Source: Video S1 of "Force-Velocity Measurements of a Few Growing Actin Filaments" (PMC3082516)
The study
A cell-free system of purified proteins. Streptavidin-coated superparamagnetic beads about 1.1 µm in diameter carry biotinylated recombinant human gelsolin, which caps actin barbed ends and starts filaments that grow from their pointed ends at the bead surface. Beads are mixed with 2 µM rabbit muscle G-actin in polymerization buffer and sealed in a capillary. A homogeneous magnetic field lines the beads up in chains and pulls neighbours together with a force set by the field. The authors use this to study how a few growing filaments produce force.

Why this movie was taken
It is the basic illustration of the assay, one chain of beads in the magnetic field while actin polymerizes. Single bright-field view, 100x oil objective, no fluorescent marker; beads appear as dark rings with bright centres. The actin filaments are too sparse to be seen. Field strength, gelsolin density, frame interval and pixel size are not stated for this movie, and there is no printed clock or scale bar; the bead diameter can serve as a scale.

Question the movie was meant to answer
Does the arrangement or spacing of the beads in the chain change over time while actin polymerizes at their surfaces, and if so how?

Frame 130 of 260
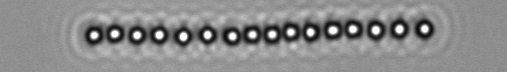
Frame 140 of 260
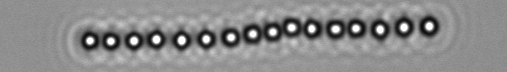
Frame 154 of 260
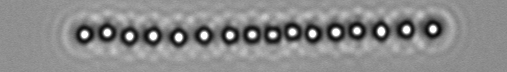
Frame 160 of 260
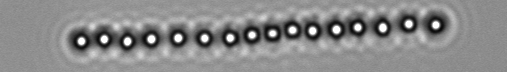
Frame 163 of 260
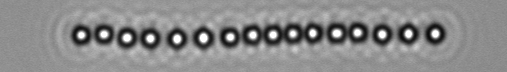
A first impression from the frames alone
Stalled gaps that spring open usually land near the chain's mean spacing, as if hidden filaments had kept growing while the beads stood still. Notes record the held jumps, but not where they land. By eye on the sheets (baseline gap about 27 sheet pixels, error about 1 pixel or 40 nm), the third is about 30-31 at frame 112 (mean about 31) and about 38 at 178 (mean about 37). The seventh is about 40 along the bead-to-bead line at 215 (mean about 40-41), and the twelfth about 42 at 252 (mean about 45). The tenth is the partial exception, about 34 at 170 (mean about 36). No jump clearly overshoots. One filament swinging upright by chance has no reason to stop near the mean. Filaments lengthening at a common rate in every gap, hidden by tilt or by beads held together, would do so. This would fit the source study's conclusion, as I recall it, that anchored filaments grow at their free rate and push through confined pivoting. With five jumps, coincidence remains possible, and magnetic load with filament count could also set the landing height.

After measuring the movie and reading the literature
Stuck bead gaps spring open, partly catching up
In one chain of magnetic beads pushed apart by growing actin, four of fifteen gaps stick while others widen and then open six times, ending at or below the chain's average spacing and, all six times, short of the gaps that never stuck.

The claim that stalled gaps return to a height shared by all gaps came out against, and the claim that filaments grow inside a shut gap cannot be tested here: the filaments are invisible, their starting length is unknown, and there is no second movie.

What is seen is this. Beads carrying actin filaments are held in a chain by a magnetic field and pushed apart as the filaments lengthen. Of fifteen gaps tracked from frame 50 to 260, four stay nearly fixed for tens of frames and open six times in all, five times within one frame. Focus, tilt and duplicated frames do not explain it. A noise-scaled detector ranks the same six openings highest, but the two of gap 3 are weaker than the worst downward step, so four of six stand clear of noise by that test.

Two of six land on the chain's mean; four land 58-133 nm below it; none overshoots. Jump size follows the deficit (r = 0.91, p = 0.02 for six events), but with one event per gap p is 0.083, and for the three largest 0.33. The mean is also a lenient target, lowered by stalled and slow gaps. Against the six gaps that never stalled, all six landings fall short by 170-310 nm. Three of six openings end in another stall, and gap 10 stays flat to the end.

One pattern favours hidden growth: landing heights rise in time order in all six openings, at 0.067 +/- 0.009 px per frame, whatever the held width. The error is too wide to say whether they follow the mean (0.066) or the faster gaps. Openings of up to 430 nm in one frame are more than growth could supply, so the filaments that carry them were there already; that is inference from the paper's 0.42 nm/s and a frame time read from Fig. 1B.

What holds the gaps is not identified. I expected a stiff link, yet only one of seven held windows is clearly quieter than free gaps of the same width (gap 10, first hold). My best explanation, at about 55%, is an unidentified restraint whose release lets each gap spring to its own balance.

The source paper makes the central argument for a whole chain: Fig. 2 squeezes it with a strong field and the mean distance springs back to the earlier line. All five figures were viewed; none plots a single gap, though Fig. 1B appears to show this chain with gap 10 still narrow. Hold-and-release by filament links is known from a Listeria model. Left as new are spontaneous single-gap stalls and their incomplete catch-up, in one chain. Many chains, and sparse filament labelling, would decide the rest.

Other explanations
1. Common-rate growth in every gap, landing on one shared height (first reader's strong form): 7%. For: landing height rises like the mean. Against: 6 of 6 short of never-stalled gaps, lasting spread between gaps (SD 3.3 px at frame 256), gap 10.
2. Slip to the next taut tether, which sets the landing: 18%; the favoured reading for gap 10. For: 3 of 6 openings end in another stall. Against: gaps 3 and 7 later widen at the chain's rate.
3. Bistability or few filaments under the magnetic pull, without adhesion: 14%. For: pull falls steeply as a gap opens; most holds (4 of 7) are no quieter than free gaps of equal width. Against: gap 10's first hold.
4. Filaments long from the start, no growth needed during the stall: 5% as the whole story. For: early landings are small. Against: the last two reach 630-720 nm.
5. Tracking, focus or tilt artefact: 1%.
Separately, the nearness to the mean could be chance whatever the mechanism: nominal p = 0.02-0.08 with all events or one per gap, 0.33 for the three largest.

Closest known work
Nearest, opened: PMC3082516 (the source). Same beads and hold-release-catch-up logic, but imposed by the field and averaged over the chain. Left as new: spontaneous stalls and openings of single gaps, and incomplete catch-up against never-stalled gaps.
PMC532387 (passages opened): simulated Listeria pauses and steps by making and breaking filament links, citing the tethered ratchet of Mogilner and Oster; the same hold-and-release idea, in nanometre steps of a branched tail.
PMC5691053 (opened by keyword only): Arp2/3 networks between magnetic cylinders; no stalls in the passages returned.
PMC3281059 (abstract only): actin attachments in bead motility. Searches found no report of single-gap stalls; papers outside the searchable set were not checked.

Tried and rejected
Tilt out of focus as cause of short gaps. Single-frame landings: residuals -3.2 to +1.1 px, ranks 1-10; steadier for windows of 5-12 frames. Full recovery to the never-stalled gaps: rejected, 34-60%. Plain step detector without noise scaling: a gap 8 step (2.2 px, frame 232) outranks the small events and down-steps reach -1.8 px; rescored in a check. Stiff link as a general cause of holds: an earlier comparison looked favourable for gaps 3 and 10; with matched windows only 1 of 7 is clear. Tilt or bend stiffness of held pairs: no consistent difference. Late widening of about 0.82 nm/s, twice the quoted 0.42 nm/s, rests on inferred timing and was not used, though it also cautions the growth arithmetic.

